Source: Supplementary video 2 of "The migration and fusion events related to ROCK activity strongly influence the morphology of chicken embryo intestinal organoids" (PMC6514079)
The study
The authors isolate fragments of intestinal epithelium from 19-day-old chicken embryos (Ross 308), embed them in a 1:1 mixture of Matrigel and tissue suspension on porous culture inserts, and follow the organoid cultures by time-lapse microscopy. Other parts of the study test bacterial lipopolysaccharide and the ROCK inhibitor Y-27632.

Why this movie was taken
It is part of the basic description of the cultures. The caption names no added treatment, so this is probably the standard medium with growth factors, but that is not stated outright. It is a single greyscale transmitted-light view from an inverted microscope (×5 or ×10 objective), with no fluorescent marker. Recording began about 1 h after the culture was set up; one image was taken every 30 min for 68 h (137 frames). The printed clock appears to read days:hours, ending at 2:20. Scale bar 50 µm.

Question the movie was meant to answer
What happens to the shape, size and position of the embedded tissue fragments over nearly three days, and how do neighbouring ones behave in relation to each other?

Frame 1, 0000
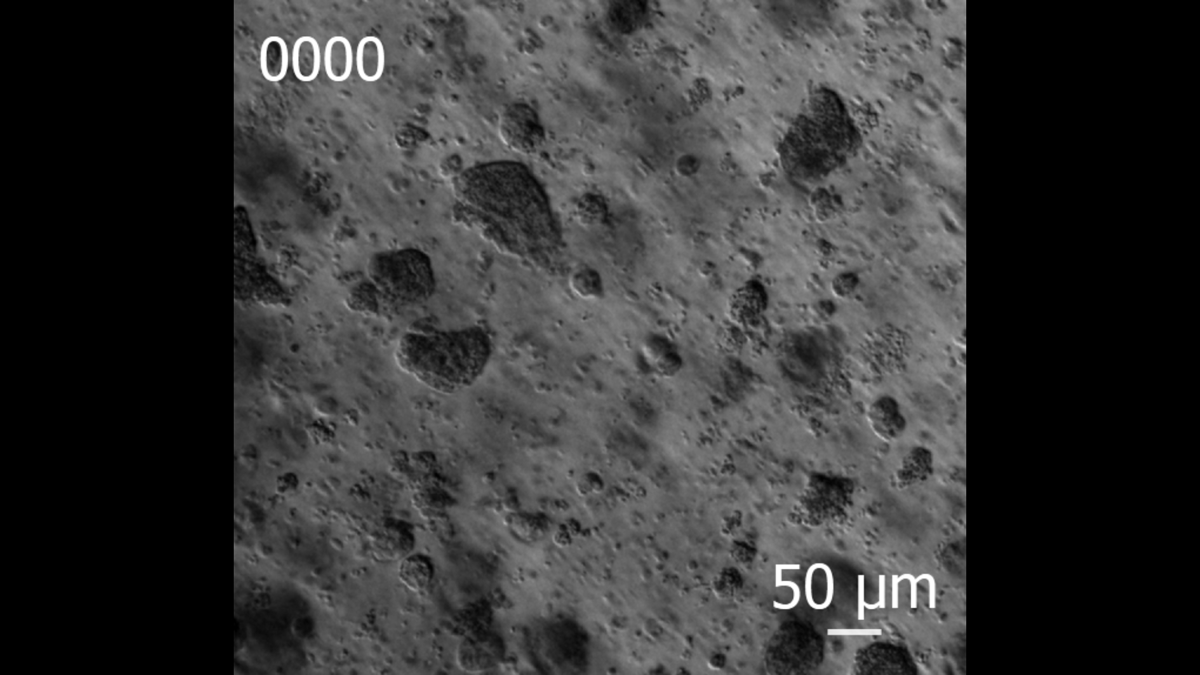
These are pieces of intestinal lining from a chick embryo about two days before hatching, suspended in a laminin-rich Matrigel. In the intact gut the epithelium is a single polarised sheet: its basal side rests on basement membrane, its apical side faces the lumen, and dividing cells near the villus bases replenish it. Isolation tears that sheet and removes much of its mesenchymal support. In other intestinal cultures, fragments that keep their cell junctions and regain matrix contact contract, seal their torn edges and enclose a lumen, which swells as the cells pump in ions and water follows; cells left without adhesion tend to die. The movie asks whether these fragments do this, and whether neighbours stay separate or join.

About an hour after plating, the tissue still carries the shape of its dissociation. The largest pieces, roughly 80–130 µm long, are dense and angular, several with one smooth contour, probably intact epithelial surface, and a ragged side where the sheet probably tore. Between them lie rounded clusters of a few cells, loose grainy aggregates, and many single cells or remnants. Blurred fragments sit at other depths, so pieces that look adjacent may not touch. No clear lumen is visible yet, although dense tissue could hide a small one.

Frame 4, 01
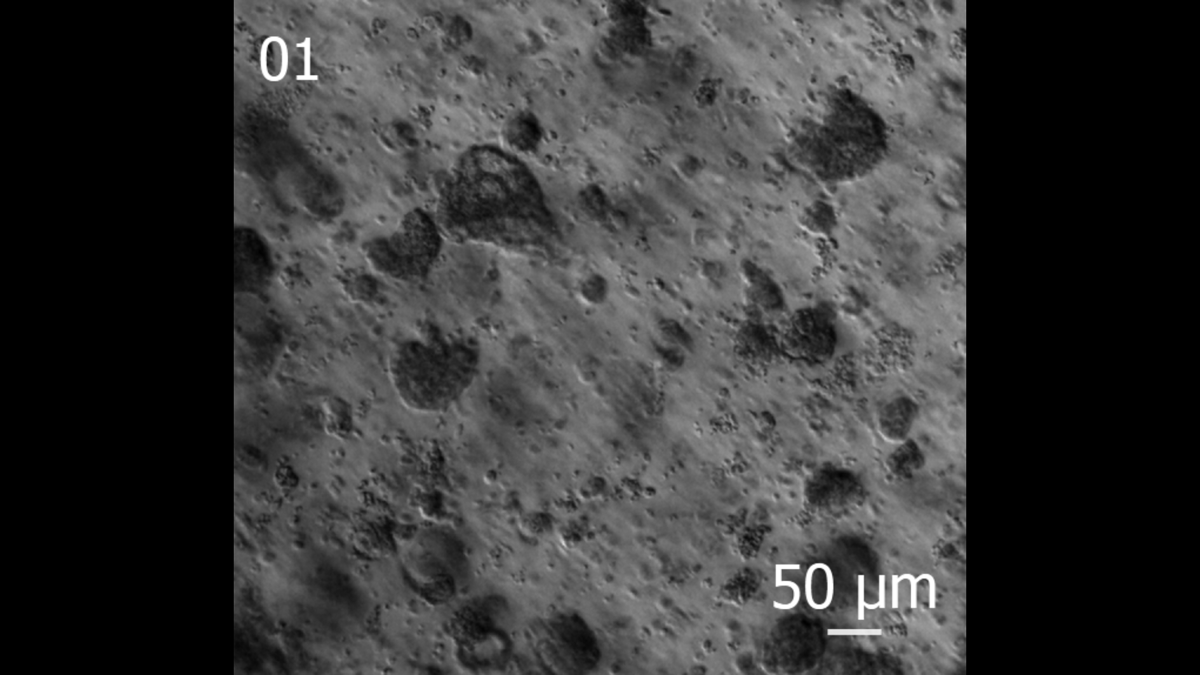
The fragments are starting to reseal and draw together. The ragged pieces have rounded: the bowl-shaped one has narrowed its concave side to a notch, and the angular piece above it rounded first, then became kidney-shaped. This fits actomyosin tension along torn edges and cadherin adhesion minimising exposed surface, though neither is visible here. Later in the interval, the largest fragment bulged along its smooth side and gained paler pockets bounded by a darker rim, probably an early lumen filling with fluid. Small pale-centred vesicles near the lower edge suggest others are following.

Neighbours are also meeting. The kidney-shaped piece has moved up against the largest fragment, leaving its small satellite behind, and on the right loose clusters have compacted against a fragment that came into focus. Such uneven displacement argues against simple drift of the whole gel; cells probably pull on the matrix or one another. Contact is not yet proof of fusion. One loose grainy aggregate has hardly changed, perhaps because its cells are dying.

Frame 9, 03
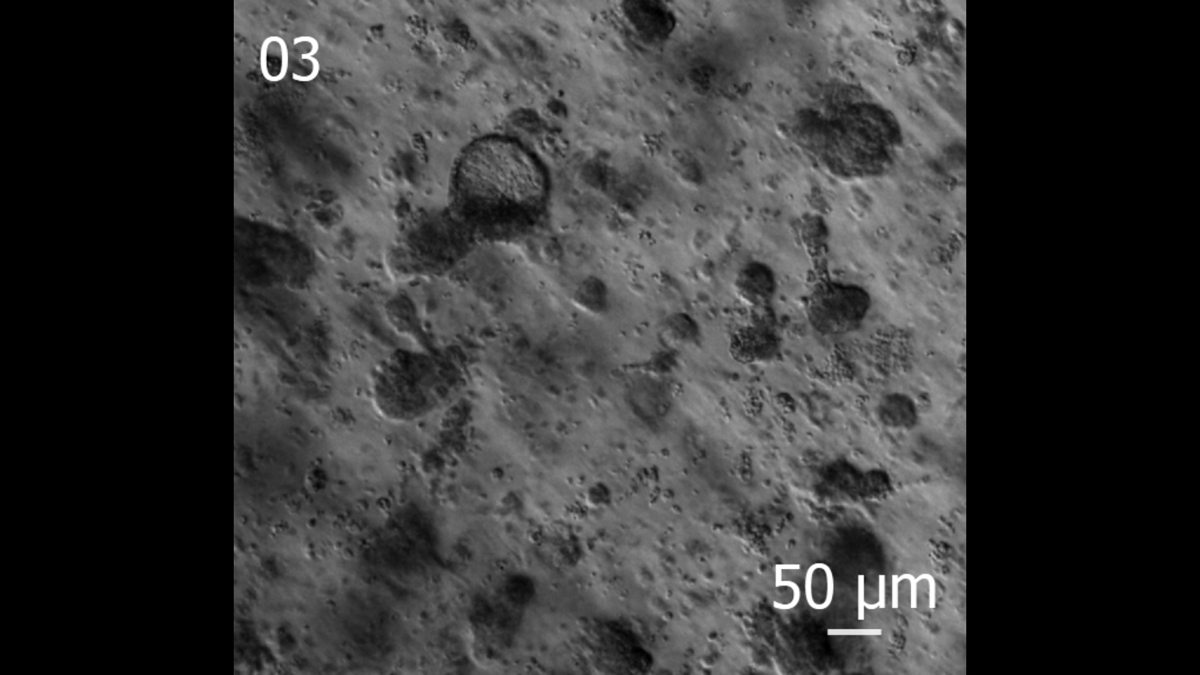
The largest fragment has become a cyst: its pale pockets merged into one lumen under a thin dome of epithelium, while its trailing corner retracted into a thick base. Inflation within about an hour is too fast for growth by division, so fluid secretion and wall stretching are likelier. In the last half hour the dome narrowed from about 105 to 90 µm, perhaps through leakage or contraction, though a focus shift could contribute.

The kidney-shaped piece first pressed against this cyst with a visible border; that border has now blurred into continuous dark tissue at the base, suggesting fusion is starting. Its abandoned satellite is instead tethered by a thin strand to the bowl-shaped fragment, whose notch has nearly closed. The strand may be cell protrusions or matrix aligned by traction.

On the right, the contact I noted earlier did not hold: that fragment pulled away toward a stalked cluster above, while its former neighbours paired up. Lower down, another small cluster left its partner and joined the fragment below. The grainy aggregate remains inert.

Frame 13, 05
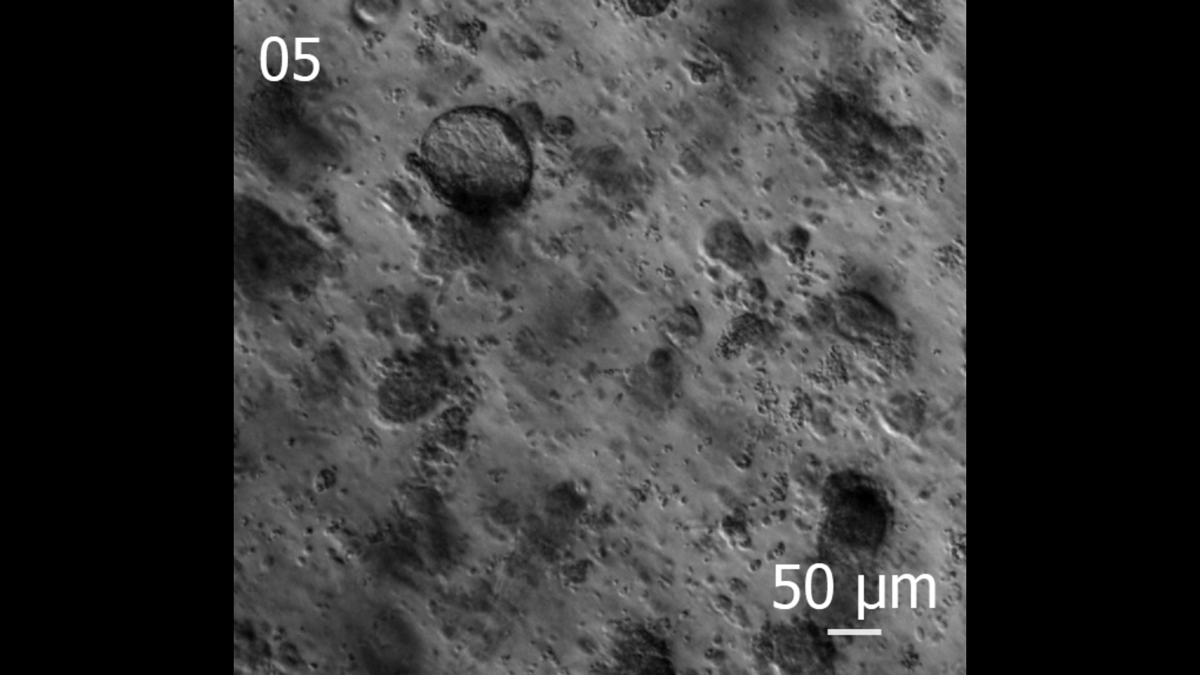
Fusion now completes in one pair of fragments. In the lower right, the two-lobed cluster first rounded into one mass, then it and the darker fragment below closed the gap between them and became a single compact body about 65 by 75 µm, all within about two hours. Adhesion and cortical tension could merge them this fast without any cell division, though it is not visible whether their epithelia have joined.

The cyst has re-expanded steadily from about 90 to 105 µm, with a rounder outline and a thinner base, so the earlier narrowing was no lasting collapse; fluid secretion probably still exceeds leakage. As the cyst shifted, its kidney-shaped partner slid beneath it and blurred, so absorption cannot be told from a change of depth.

Other links failed: the stalk on the right broke or retracted, and the pair beside it drew apart. The large upper-right fragment now looks ragged, through spreading, cell shedding or partly defocus. The grainy aggregate still does not compact.

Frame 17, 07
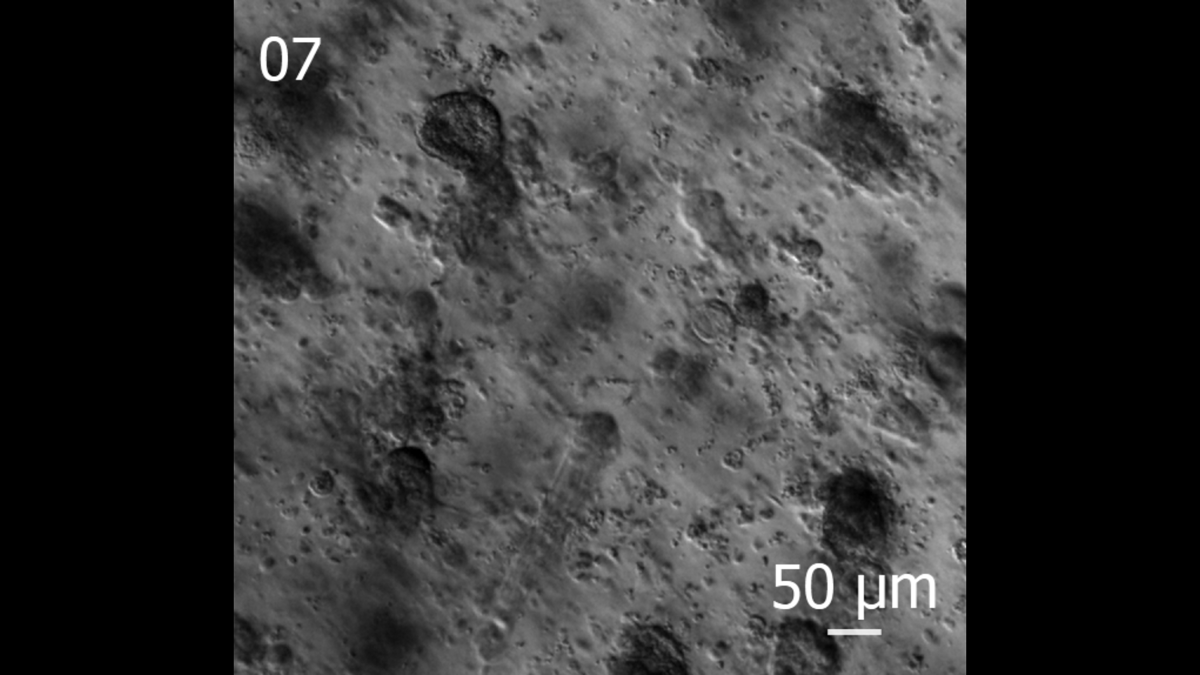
The cyst has lost its lumen pressure. It first stretched to about 110 µm, then shrank to about 75 µm within roughly an hour, so about two-thirds of its volume went if it stayed roughly spherical. Secretion stopping could not do this; the wall probably leaked or tore, and epithelial tension expelled the fluid. The wall stays closed and looks darker and thicker. Its base now draws out into a neck running into its ragged partner, so the two do seem attached.

The bowl-shaped fragment has come apart instead: between 06 and 07 its smooth outline broke up into loose, grainy tissue, while a dark fragment rose into focus beneath it and advanced some 40 µm toward it.

Fragments are also travelling far. One in the lower centre advanced about 75 µm, trailing a straight streak some 200 µm long, either a track in the gel or stretched tissue. The smooth-sided fragment on the right moved about 95 µm, up against a rounded neighbour, on a course roughly at right angles to the first. Such different headings favour local traction over drift of the whole gel.

Not all grainy material is inert: one grainy aggregate gathered around a small cluster and compacted into a dark ball, beside a thin-walled vesicle about 40 µm wide.

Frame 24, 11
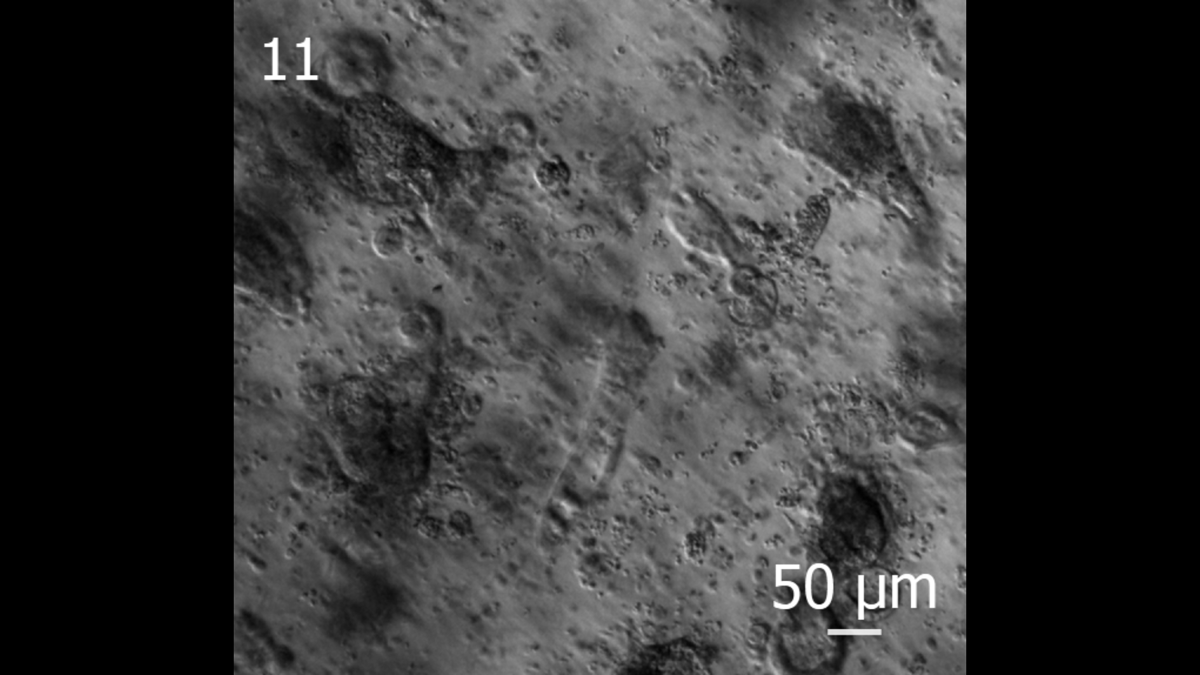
The cyst resealed and then gave up its spherical form. From about 75 µm it re-expanded to 90–100 µm by clock 10, so whatever leaked had closed well enough to hold fluid. Within the last hour it was drawn into a spindle between its ragged base, now a taut cord with a smooth concave edge, and a blurred mass on its other side. That shape suggests pulling by attached tissue, while the fluid was probably lost or redistributed; continuity with the new mass is unproven.

The dark fragment that had risen from deeper in the gel pressed into the loosened bowl-shaped tissue by about clock 09, and the two now form one grainy mass roughly 95 µm across. Tissue that has lost its outline can therefore still enter a new body, although it is not visible whether their epithelia are continuous.

Compaction elsewhere was reversible: the dark ball I described has loosened into scattered cells, perhaps dying, while the neighbouring vesicle persists, now apparently subdivided.

The travelling fragment advanced about another 100 µm, and the rear of its streak followed, which favours trailing tissue over a fixed gel track.

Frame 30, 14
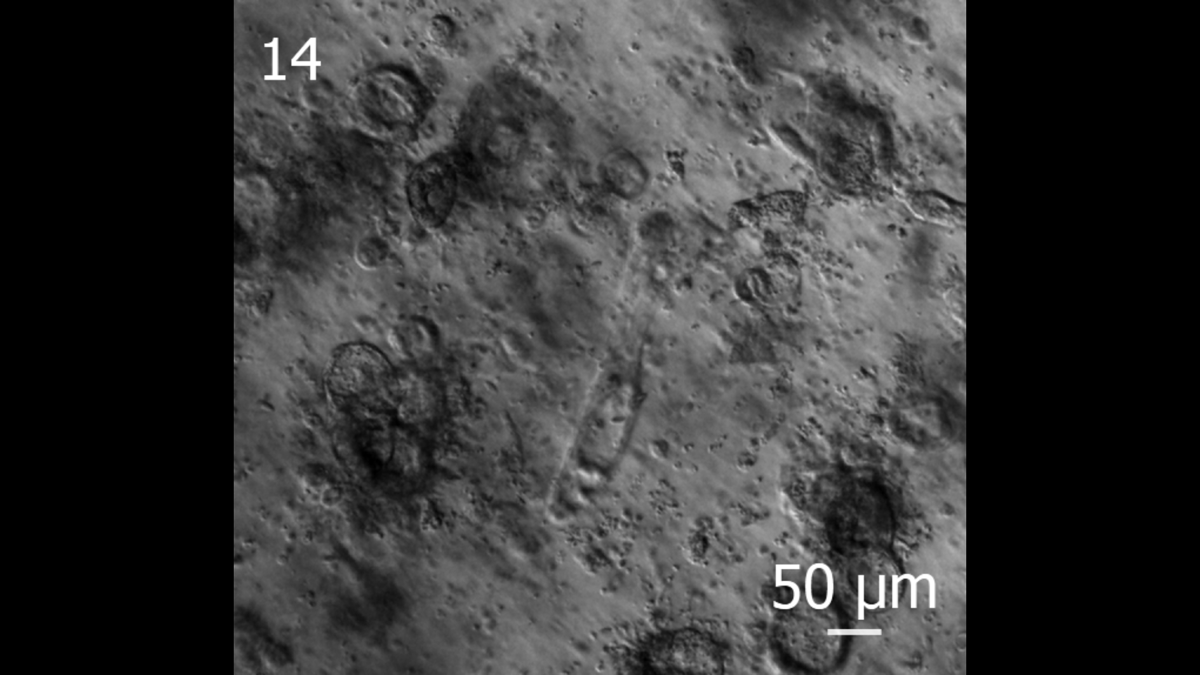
The spindle has resolved into two bodies instead of settling as one organoid. The taut cord slackened within about half an hour and the tissue broadened. By clock 13 a dense oval, now about 45 by 70 µm, had separated from a hazier mass roughly 100 µm wide that moved away but still touches it. Probably the attached tissue released its pull, letting cortical tension round up each part. Which body inherited the old cyst wall cannot be told.

The mass formed from the bowl-shaped tissue and the fragment that rose beneath it now shows several rounded compartments, the clearest about 65 µm across. Joining has thus not produced one shared lumen; separate cavities may fuse later.

The travelling fragment's leading end advanced another 90 µm or so, while the rear stayed nearly still, leaving a pale, parallel-sided path over 250 µm long with a capsule-like body inside. A drawn-out epithelial tube or a channel opened in the gel would both fit. In another field from the same study, a parallel-walled tube of this kind grows out of an epithelial fragment and later shortens, which moderately favours tissue.

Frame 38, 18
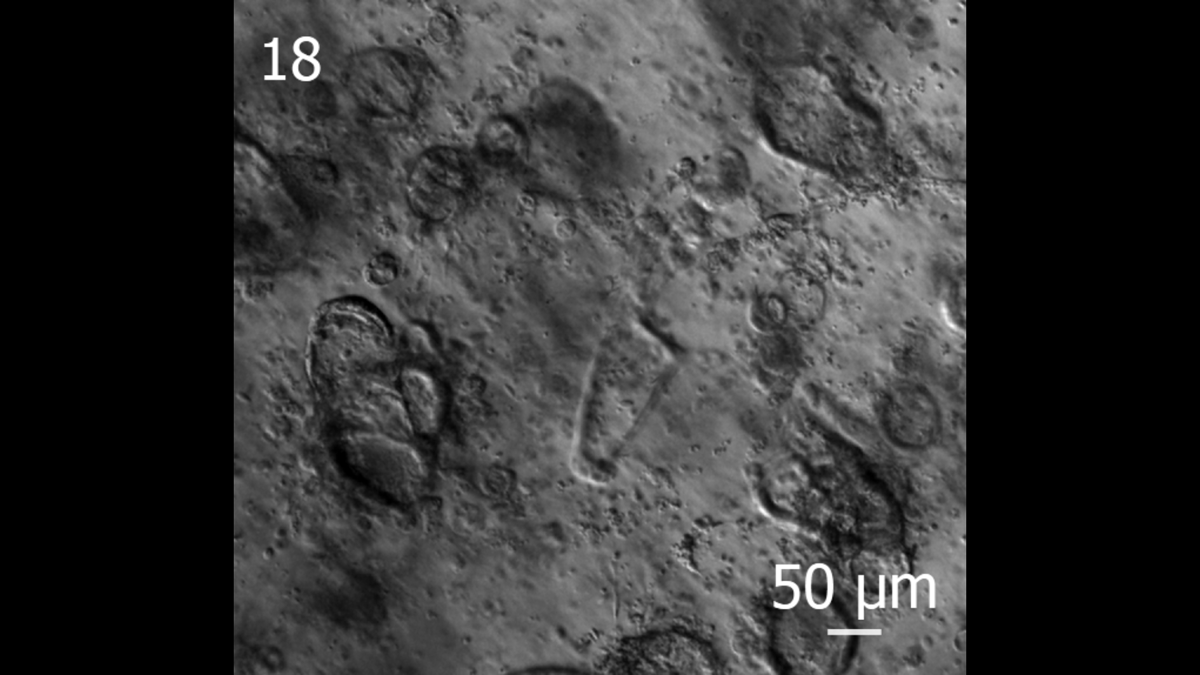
The compartmented mass is reorganising into one smooth-walled, multichambered organoid. Its ragged margin has largely cleared and its left lobe lengthened, taking the whole from about 145 to 200 µm. Several internal partitions seen midway have thinned or vanished, leaving about three main compartments. Cells probably secrete fluid into neighbouring lumens that are starting to join, although a focus shift could hide a septum.

The travelling fragment's long path shortened within about an hour around clock 17, and what remains is a wedge-shaped pocket some 160 µm long with a sharp, taut corner. Such recoil fits a stretched epithelial sleeve better than an open gel channel, though it does not exclude one. The leading cluster moved on another 80 µm and rounded up, with no visible link behind it.

Traction still seems to shape the surroundings: the upper-right fragment smoothed its outline, while the grainy patch below was drawn into a strand toward its base. The dense oval and hazy mass moved further apart, with a small vesicle now between them, formed there or newly in focus.

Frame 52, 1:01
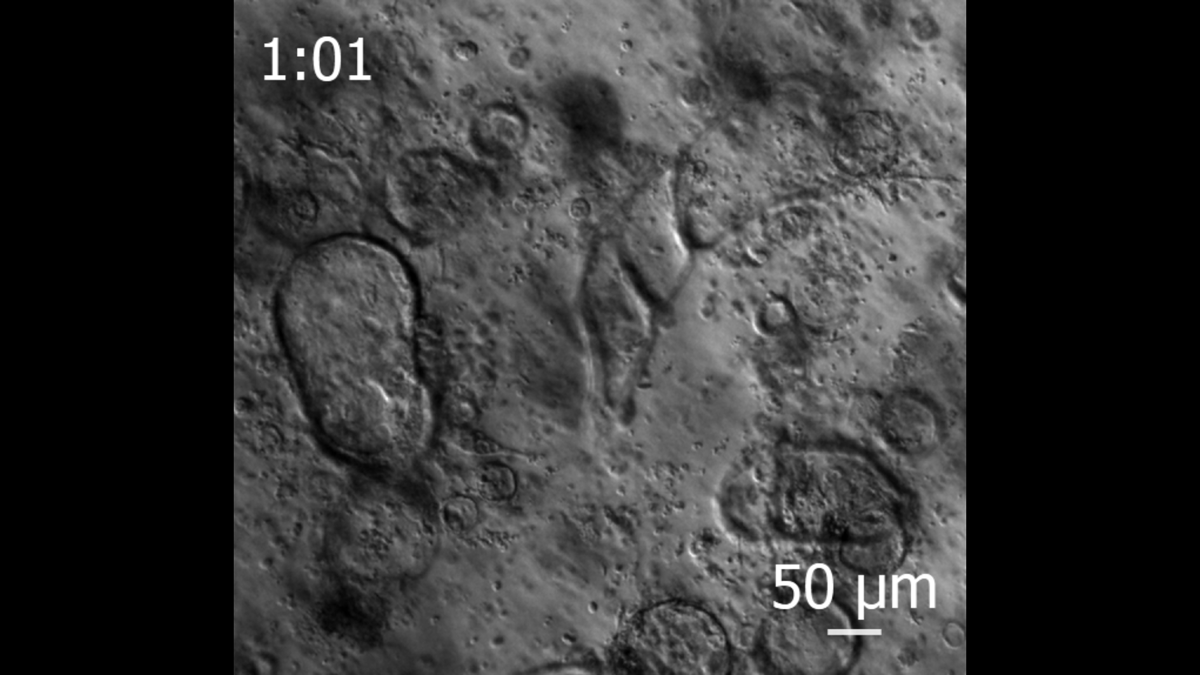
Partial fusion is becoming complete: the multichambered organoid now holds essentially one lumen. Its septa faded first in the main lobe, by clock 20; the side chamber lasted until after clock 22, then opened. An infold or cell cluster remains at the lower end. The wall has smoothed into an ovoid of about 130 by 220 µm, as expected if fluid pressure evens out once septa retract or break, so earlier compartments were an intermediate.

The wedge-shaped pocket has meanwhile joined a larger network. It stretched toward the upper-right fragment, whose corner advanced over 100 µm to meet it, and vesicles and cell clusters in the gap were probably drawn in. By clock 22 their walls were continuous. Now thin septa meeting the outer walls at angled junctions, as in foam, separate the compartments, supporting an epithelial sleeve over a gel channel. The septum has moved into the pocket, perhaps pushed by higher pressure beyond it.

The ragged lower-right tissue is also closing into smooth-walled compartments around dense material, possibly shed cells.

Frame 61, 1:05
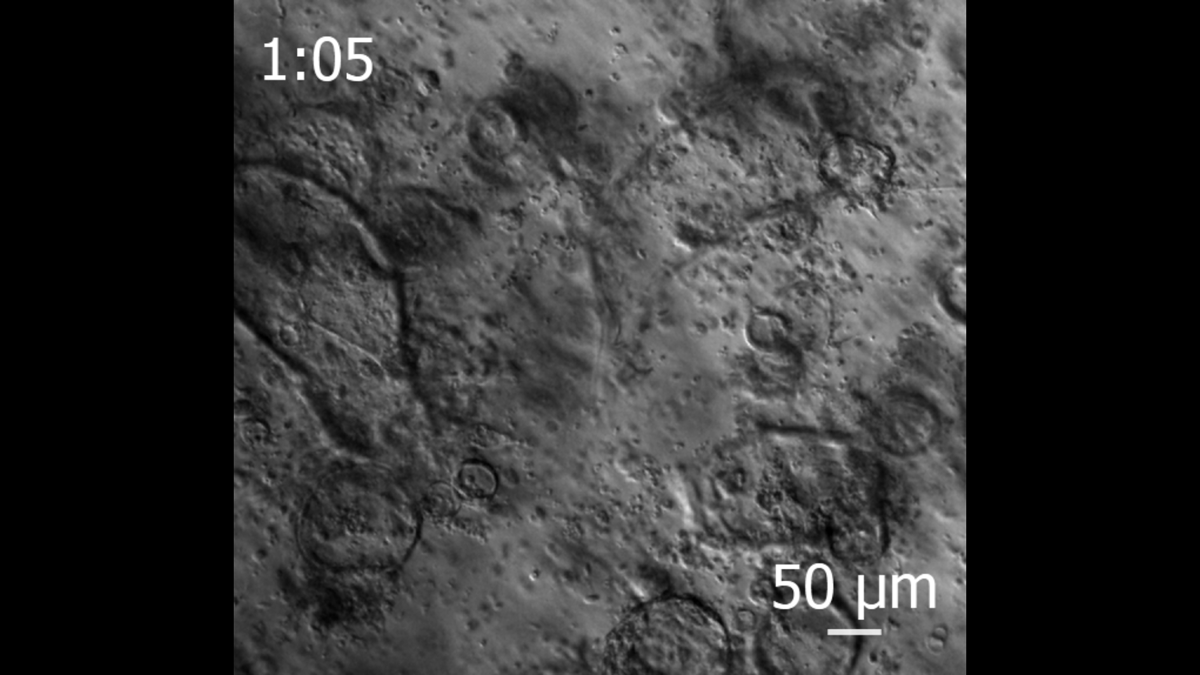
The two largest lumens are still growing by joining neighbours. From about clock 1:03 the ovoid organoid broadened toward the tissue on its upper left, and its smooth wall now runs out of view while its lower end has tapered. Two hours is quick for growth by division, so it more likely opened into an adjoining cavity, with fluid and wall tension reshaping both. A faint line crossing it may be a leftover septum or a fold; the junction itself lies partly out of view.

In the foam-like network, the septum next to the upper-right compartment was lost by 1:02, merging two chambers. The remaining septum stayed until about 1:04, then the pocket's walls faded and the advancing corner drew back slightly. Rupture with recoil is plausible, but the tissue also blurs, so a depth change may contribute. Fusion here was therefore not clearly stable.

The lower-right tissue has lost its smooth left lobe and looks ragged again, weakening my reading that it was sealing. Below the ovoid, a thin-walled vesicle about 115 µm wide is now distinct, inflated or better focused.

